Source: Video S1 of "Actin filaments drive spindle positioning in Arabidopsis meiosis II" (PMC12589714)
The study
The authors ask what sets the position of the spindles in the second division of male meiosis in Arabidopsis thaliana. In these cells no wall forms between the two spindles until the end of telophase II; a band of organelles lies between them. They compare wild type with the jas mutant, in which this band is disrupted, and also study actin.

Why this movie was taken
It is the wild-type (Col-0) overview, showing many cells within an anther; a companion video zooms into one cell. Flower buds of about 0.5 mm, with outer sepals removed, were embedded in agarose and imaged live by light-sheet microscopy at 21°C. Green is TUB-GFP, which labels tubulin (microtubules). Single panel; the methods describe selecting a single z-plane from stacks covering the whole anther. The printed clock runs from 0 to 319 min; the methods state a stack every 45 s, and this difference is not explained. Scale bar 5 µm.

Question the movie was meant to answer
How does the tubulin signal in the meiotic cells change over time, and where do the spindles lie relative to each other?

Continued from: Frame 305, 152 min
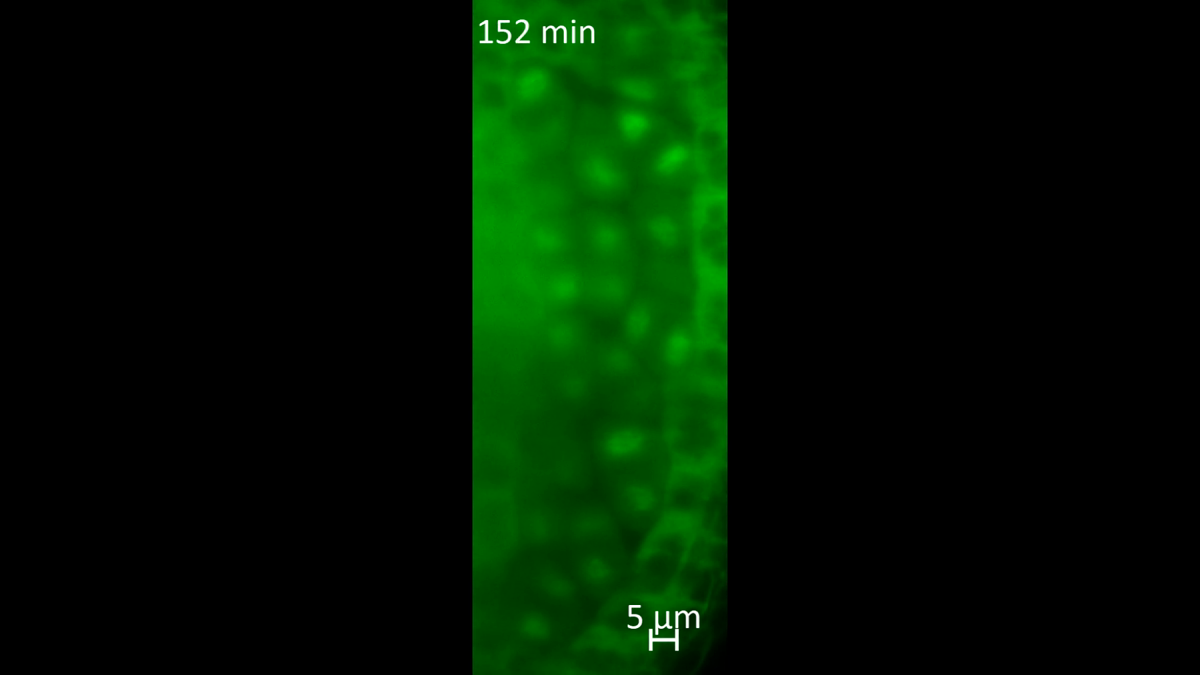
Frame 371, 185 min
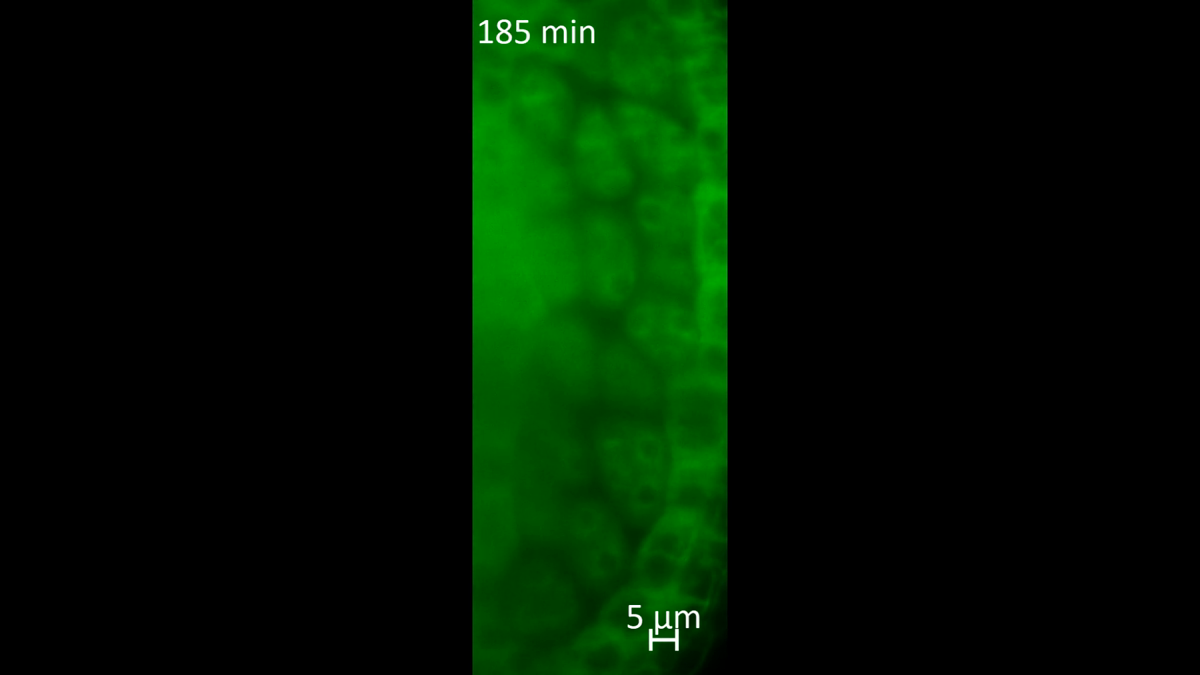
The meiocytes complete the second nuclear division, passing through anaphase II into telophase II. Spindles mature slowly until about 164 min. Anaphase II then takes only minutes: between 164 and 168 min the lower crosswise spindle lengthens from about 6.5 to 8.5 µm and its sister becomes a thin bar beside it. By 170–174 min the arrays shorten to dimmer central bodies with curved arcs near some ends, probably midzones between separating chromosomes. Cytoplasmic TUB-GFP rises as they fade, consistent with disassembly releasing tubulin.

The paired arrays also draw together. Their centres stand about 9.5 µm apart in the upper cell and 11 µm in the lower one until 164–166 min, then close to about 7 µm in both by 172–174 min, though tilt could contribute. In the lower cell the crosswise array swings by some 40° meanwhile, so the two midzones end nearly parallel in this projection. Spacing is therefore not fixed throughout meiosis II.

By 176–180 min small, rimmed discs exclude tubulin, probably new nuclei with re-formed envelopes. In the lower cell the two clear ones face the tapetum, about 9 µm apart, near the outer end of each spindle, so they are probably products of different spindles. Their partners are unclear. TUB-GFP persists between nuclei, partly as bright patches that may be interzonal microtubules, but no complete partition is evident.

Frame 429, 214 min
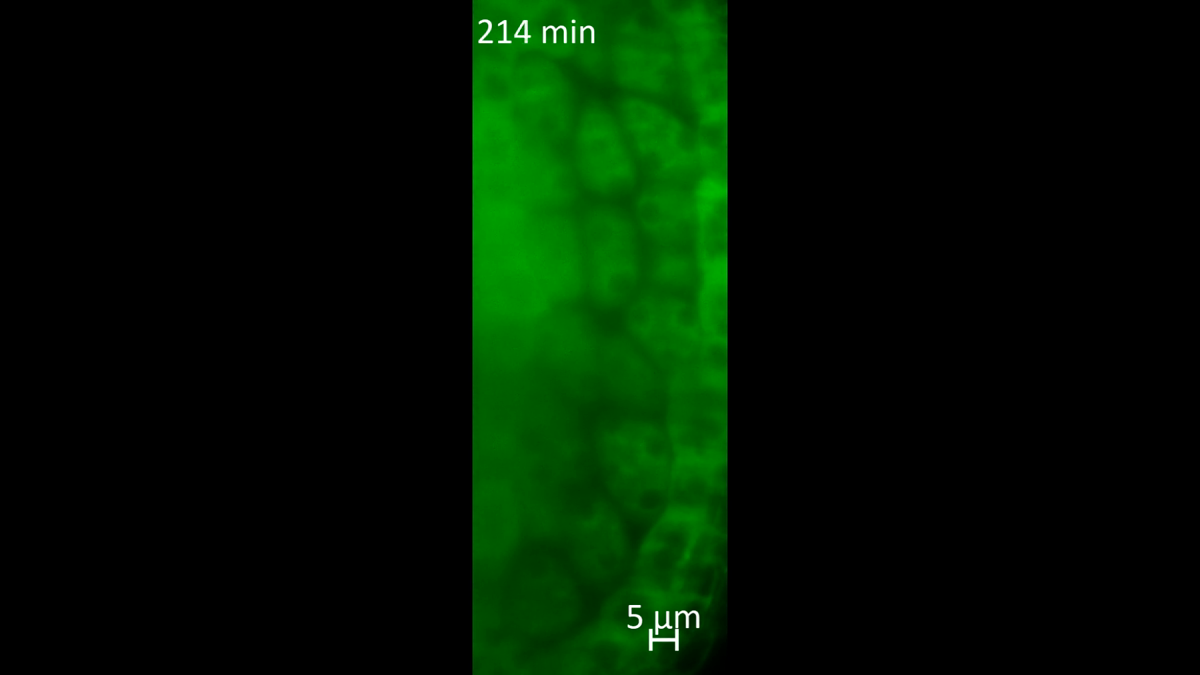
The meiocytes remain in late telophase II, enlarging their new nuclei and reorganizing the microtubules between them before cytokinesis. This is slow compared with spindle assembly. In the lower flank cell, the nuclei become larger, darker discs that exclude TUB-GFP, growing from about 3 to 4–4.5 µm, and the two beside the tapetum drift from about 9 to nearly 11 µm apart. Expansion of the re-formed envelopes and microtubules radiating from them could do both, though focus may contribute. From about 196 min a dark bay indents this cell's tubulin on the side away from the tapetum, probably a third nucleus pressed against the cell edge.

TUB-GFP persists between these nuclei as diffuse, partly strand-like signal. In the upper column cell, a bright patch stands out until about 194 min, then fades by about 206 min, and a faintly ringed disc appears beside it by 209 min. This could be an interzonal array dissolving next to a new nucleus, or that nucleus moving into the plane.

In Arabidopsis, radial arrays around each telophase II nucleus precede simultaneous cytokinesis into four [PMC3084865]. Here no cell is visibly partitioned or furrowed, which fits the delayed division, although walls are unlabelled.

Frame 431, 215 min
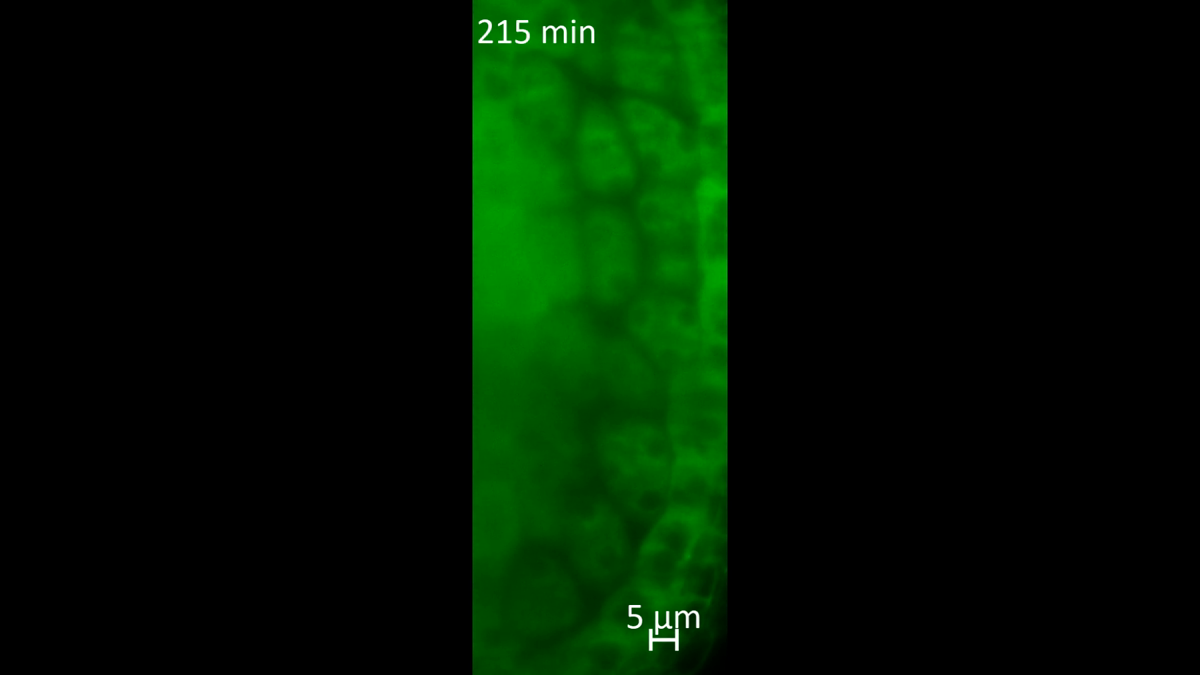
The meiocytes show no clear biological change over this minute and remain in late telophase II. In the lower flank cell, the nucleus nearest the tapetum's lower edge still excludes TUB-GFP, while the one above it becomes less distinct. The somatic cells also change in outline and detail at the same moment, including non-dividing wall layers, so a small shift of the optical plane is the likelier cause than envelope breakdown or tubulin entering the nucleus.

Diffuse TUB-GFP persists between the new nuclei, probably including the internuclear microtubules expected before cytokinesis, but it forms no sharper array. No meiocyte is visibly furrowed or partitioned. The nuclei therefore appear to be still sharing one cytoplasm, and this step says nothing new about what holds them apart.

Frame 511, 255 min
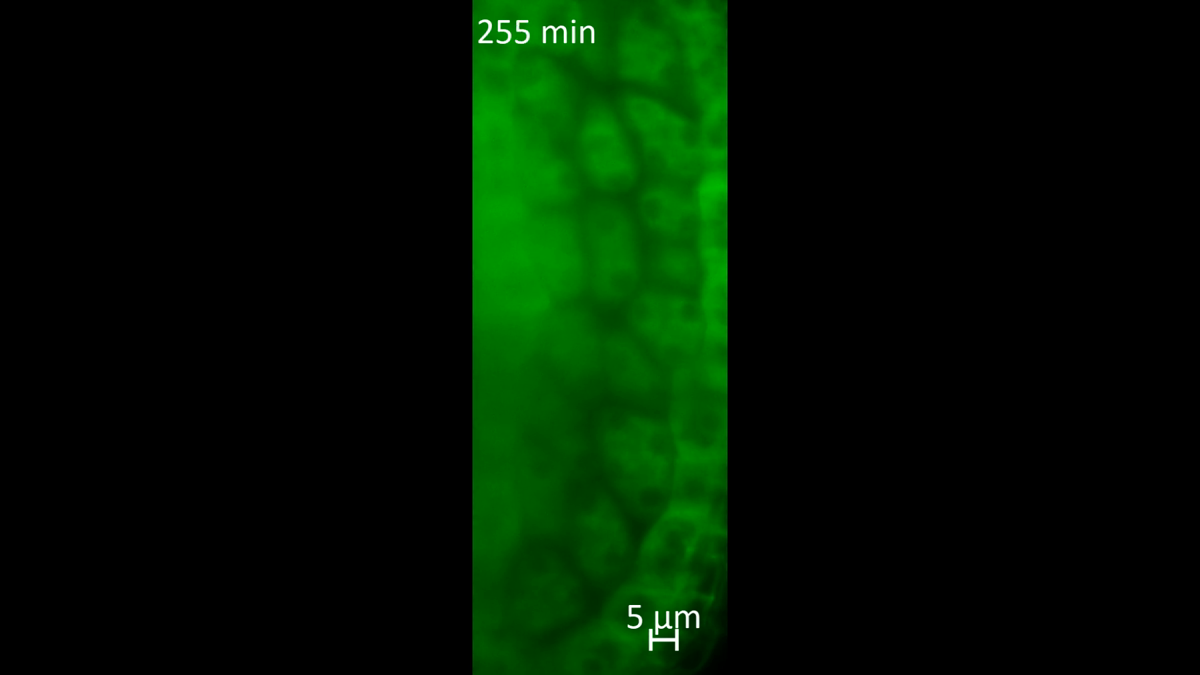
The meiocytes remain in late telophase II for these 40 min, holding their new nuclei apart in a cytoplasm that still looks undivided. In the upper flank cell, three rounded zones that exclude TUB-GFP, probably three of the four nuclei, sit near the cell's edges roughly 8–10 µm apart and barely move. The fourth may lie outside the plane, as expected for the tetrahedral arrangement known from Arabidopsis tetrads.

The signal between these nuclei stays diffuse. Brighter patches stand out around 222–242 min, then look smoother by 255 min. Internuclear microtubules could be rearranging or loosening, but the patches vary in sharpness along with neighbouring cells, so focus may account for it.

Stable positions fit the idea that radial microtubules from each nucleus meet midway and space the nuclei, which in other work marks the future division planes. No furrow or tubulin-free partition appears here, so cytokinesis is not evident in this plane.

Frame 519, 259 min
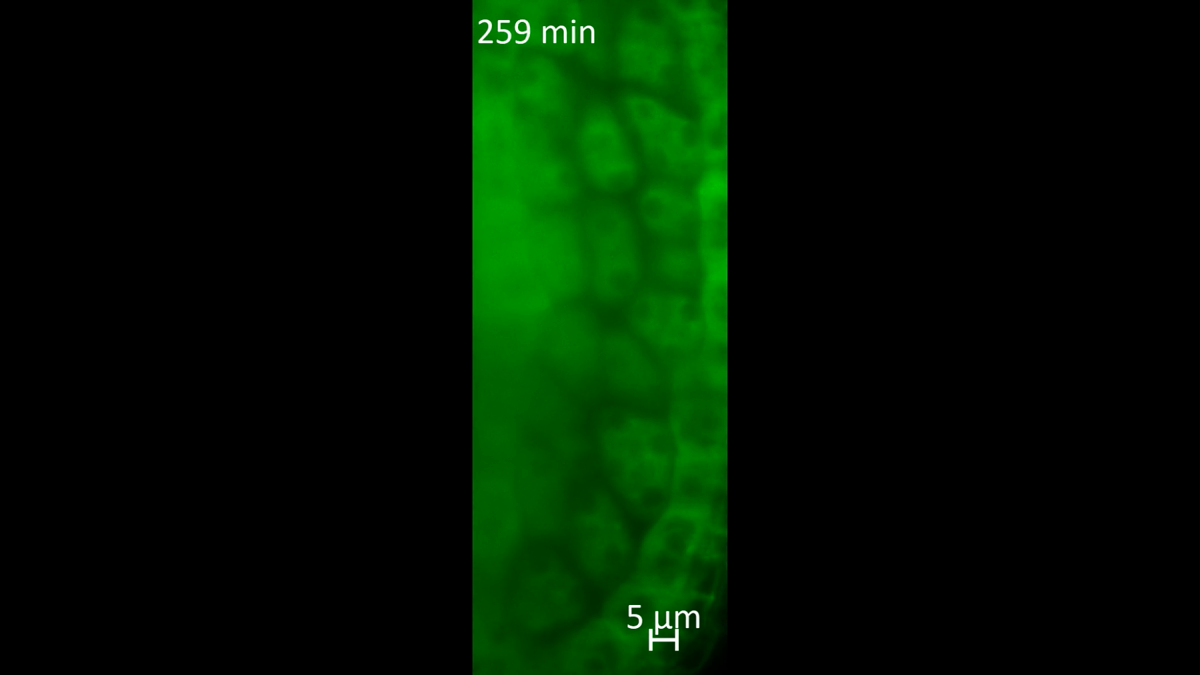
The meiocytes remain in late telophase II, with no clear biological step over these four minutes. Their new nuclei still exclude TUB-GFP. Several become slightly better outlined, including one near the top of the upper flank cell and one in the cell just below it, while a faint disc shows more clearly inside the upper column cell. Nuclei in the non-dividing tapetal cells near the lower flank also sharpen, so a small focus shift is likelier than a new round of microtubule gathering on the envelopes.

Positions hold: in a mid-flank meiocyte, two nuclei stay at opposite sides, about 9 µm apart, with TUB-GFP filling the cytoplasm between them. This fits continued spacing by internuclear microtubules, although individual arrays are not resolved. No furrow or tubulin-free partition crosses any meiocyte, so cytokinesis is still not evident in this plane, more than an hour after the new nuclei appeared.

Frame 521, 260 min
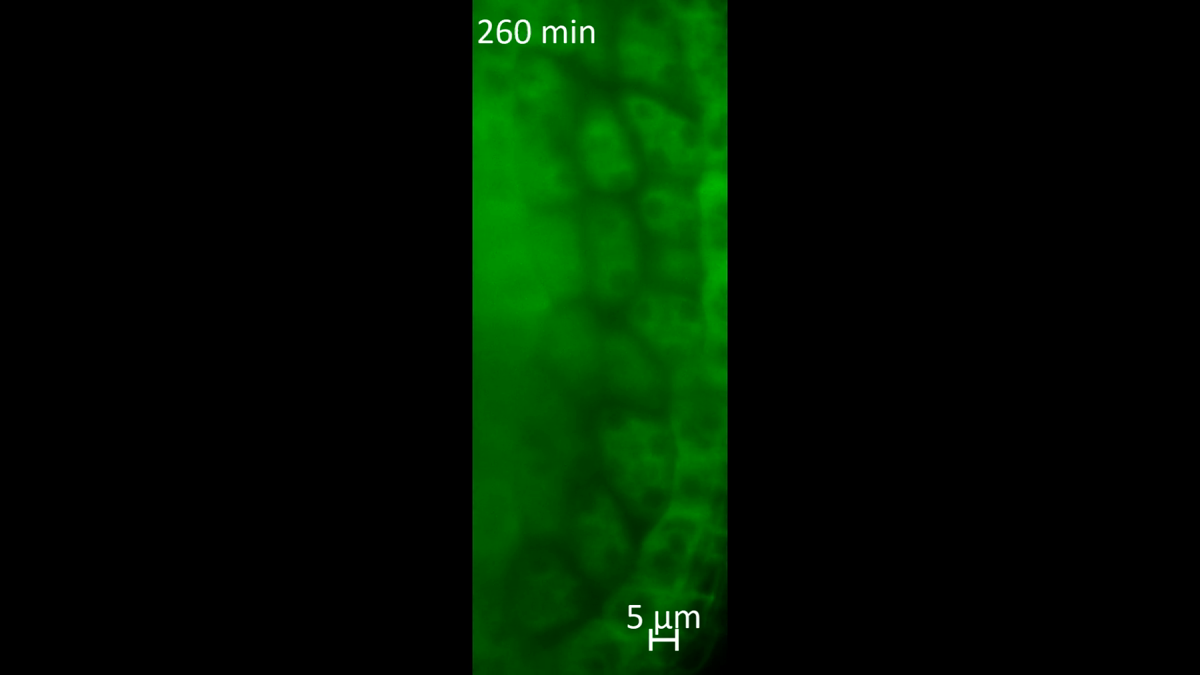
The meiocytes show no clear biological change over this minute and remain in late telophase II, with nuclei apart and the cytoplasm undivided in this plane. In the long column cell, the nucleus at the lower end gains a slightly clearer TUB-GFP rim and still excludes tubulin. Its probable sister at the opposite end, about 11 µm away, stays faint. The disc in the column cell above becomes harder to see at the same time. Outlines that sharpen in one cell and soften in its neighbour suggest a slight shift of the optical plane rather than new microtubule gathering on the envelopes.

TUB-GFP still fills the cytoplasm between these two nuclei, without a tubulin-poor gap or furrow. The holding state therefore continues, probably with internuclear microtubules too fine to resolve here, and a single minute cannot show whether they are being reorganized for cytokinesis.

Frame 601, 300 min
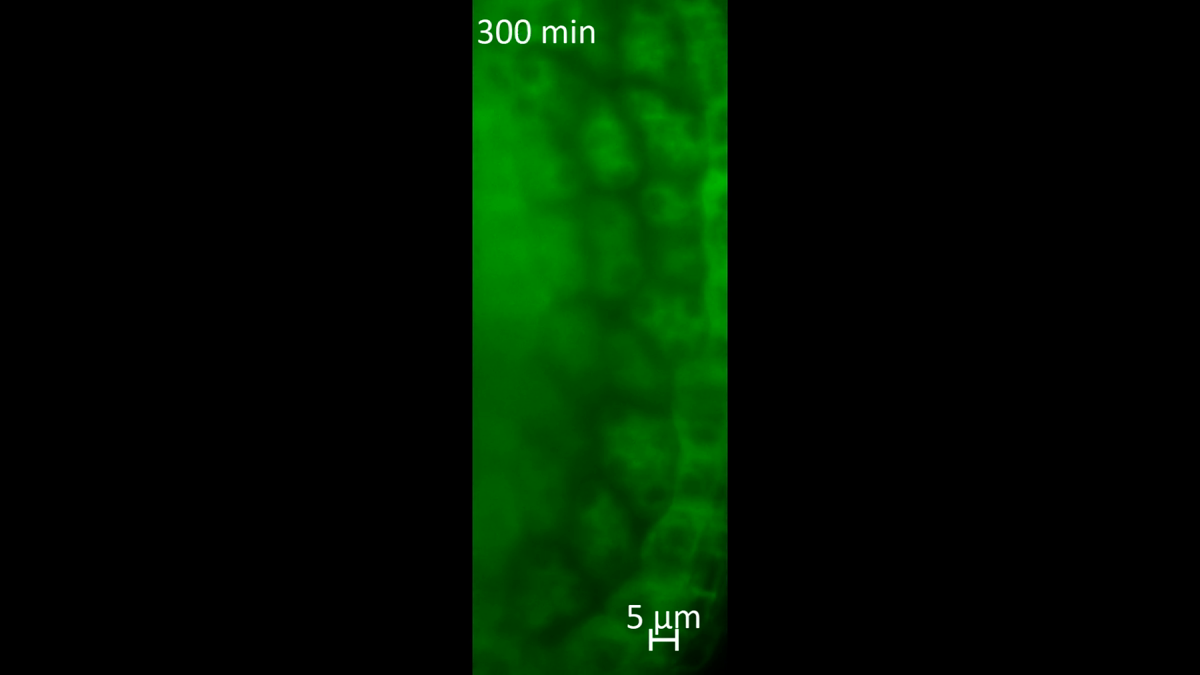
The meiocytes remain in late telophase II, but in one clear cell tubulin between the new nuclei seems to be concentrating modestly, possibly as it prepares for cytokinesis. In the upper flank cell, the nucleus at the top loses its crisp outline by about 274 min. TUB-GFP brightens just beneath it from the 270s, and by 300 min it forms a short band, about 7% above the rest of the cell, between this nucleus and the cell's centre, beside a small step in the cell's outline. Opposing microtubules may be gathering into an internuclear array there, as known from tetrad-forming meiocytes.

The two lower meiocytes look more star-shaped, with tubulin-rich points between dark bays at their edges. In the smaller one the bays lie close to where ringed nuclei were seen at 185 min, so they are probably peripheral nuclei with little cytoplasm outside them rather than new ingrowths of the cell surface. Tubulin contrast inside these two cells does not rise overall, so their shape alone is weak evidence for a new array; walls and membranes are unlabelled.

The nuclei show no clear net change in spacing. No tubulin-free partition crosses a cell, so cytokinesis is suggested at most, not shown.

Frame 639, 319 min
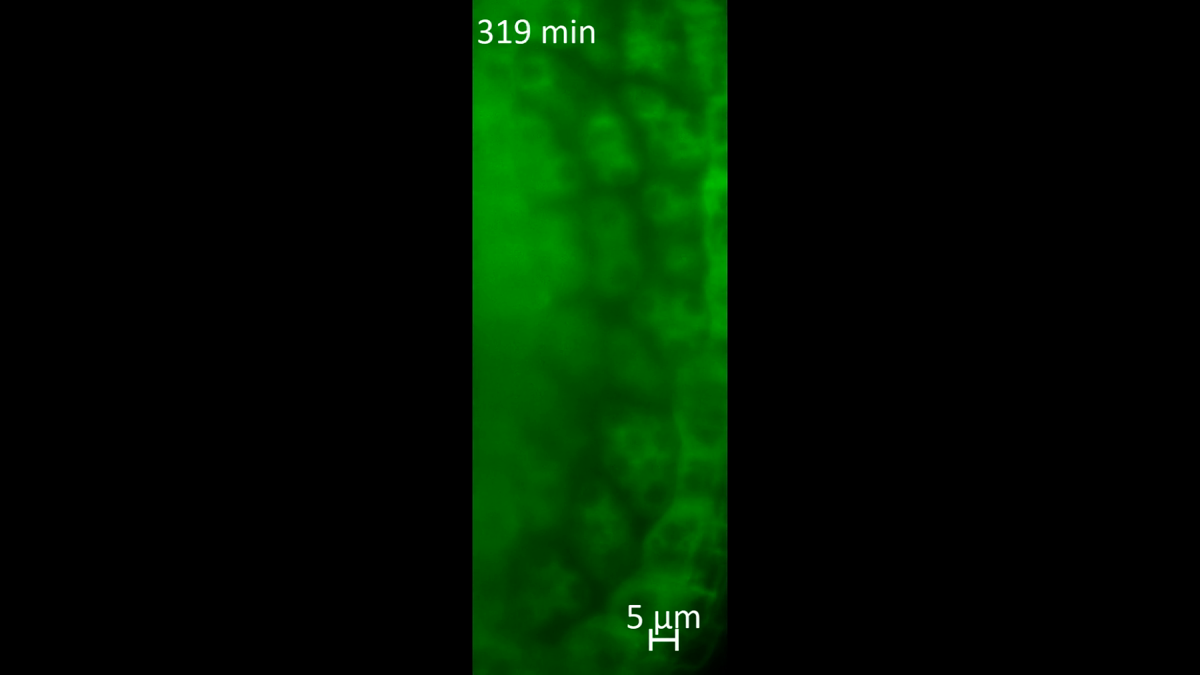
The meiocytes end the movie in late telophase II, keeping tubulin concentrated between and around their nuclei, probably in preparation for cytokinesis. In the upper flank cell, the TUB-GFP band beneath the top nucleus stays in place for all 19 min. Its brightness fluctuates without a steady trend, but its fixed position supports a real internuclear array more than a passing focus effect.

The lower meiocytes keep their star shape, and by 319 min the largest shows clearer tubulin-rich arms between dark bays. This fits microtubules radiating between peripheral nuclei, although early surface ingrowths would look similar. The upper column cell gains a brighter cap over a dimmer zone, perhaps microtubules at a nuclear rim; tapetal detail also sharpens, so focus may contribute to both changes.

Nuclear spacing shows no clear change. No tubulin-free partition crosses a cell, so the recording stops before cytokinesis is demonstrated, and it cannot test whether the unlabelled organelle band positions the spindles.

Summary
Male meiocytes divide their nuclei twice before dividing their cytoplasm, repeatedly rebuilding microtubules around chromosomes without centrosomes. TUB-GFP gathered around intact nuclei by 38 min, entered them at 44–46 min as envelopes broke down, and formed compact first spindles by 50 min. These were refined until about 76 min, then split in anaphase I (78–83 min). Midzones faded from 84–86 min, and daughter nuclei that excluded tubulin had re-formed by 88–92 min. During interkinesis sister nuclei swelled and moved from about 9–10 to 12–13 µm apart by 112–124 min, then drew back to 10–10.5 µm by 137 min as rings regathered from about 129 min. Envelopes broke down at 138–141 min, and second spindles formed where those nuclei stood. Anaphase II came at about 165–168 min, midzones faded by about 178 min, and new nuclei appeared at 176–185 min. Tubulin then stayed mostly diffuse between nuclei for over an hour, with a modest band in one cell from about 280 min, possibly ahead of cytokinesis. No partition was seen. Neighbouring cells kept close but imperfect synchrony.

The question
The movie answers the first part clearly for meiocytes in focus: tubulin cycles from perinuclear rings to spindles to diffuse cytoplasm, twice (38, 46, 72, 83, 92, 138, 152 and 185 min). It answers the second partly. Second-division spindles form as separated pairs, about 10–11 µm apart in the two clear cells (145–152 min), hold that spacing until 164–166 min, then close to about 7 µm by 172–174 min. The outer upper spindle and one lower spindle lie roughly across the line joining the sisters. The relative angle of sisters is uncertain, because one plane hides tilt and some partners. The organelle band, actin and *jas* are not shown here, so the cause of this spacing is untested; in the companion *jas* movie, paired arrays in some cells merge into one body around 145–155 min.

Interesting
1. Sister nuclei first separated to 12–13 µm, then returned about 2 µm before their envelopes broke down, as rings regathered. Spindle spacing may therefore be set by an inward step late in interkinesis, not only by the first division. Fairly sure of the movement in both clear cells, unsure of the cause; track nuclei and the organelle band in 3D, including in *jas* and after actin disruption.

2. Sister arrays drew 2.5–4 µm closer at 165–174 min, starting with spindle elongation in anaphase II. The spacing constraint may loosen, or elongating spindles may be redirected by the cell edge. Moderately sure of the timing, less of the distance, since tilt and changing midzone shape could contribute; track 3D spindle centres with chromosome markers.

3. The ring before meiosis II built in about ten minutes, whereas the first took about 40 min. Interkinesis cells may retain active nucleation factors or microtubules. Moderately sure of the timing, unsure of the cause; image γ-tubulin and microtubule plus-end markers through both rings.

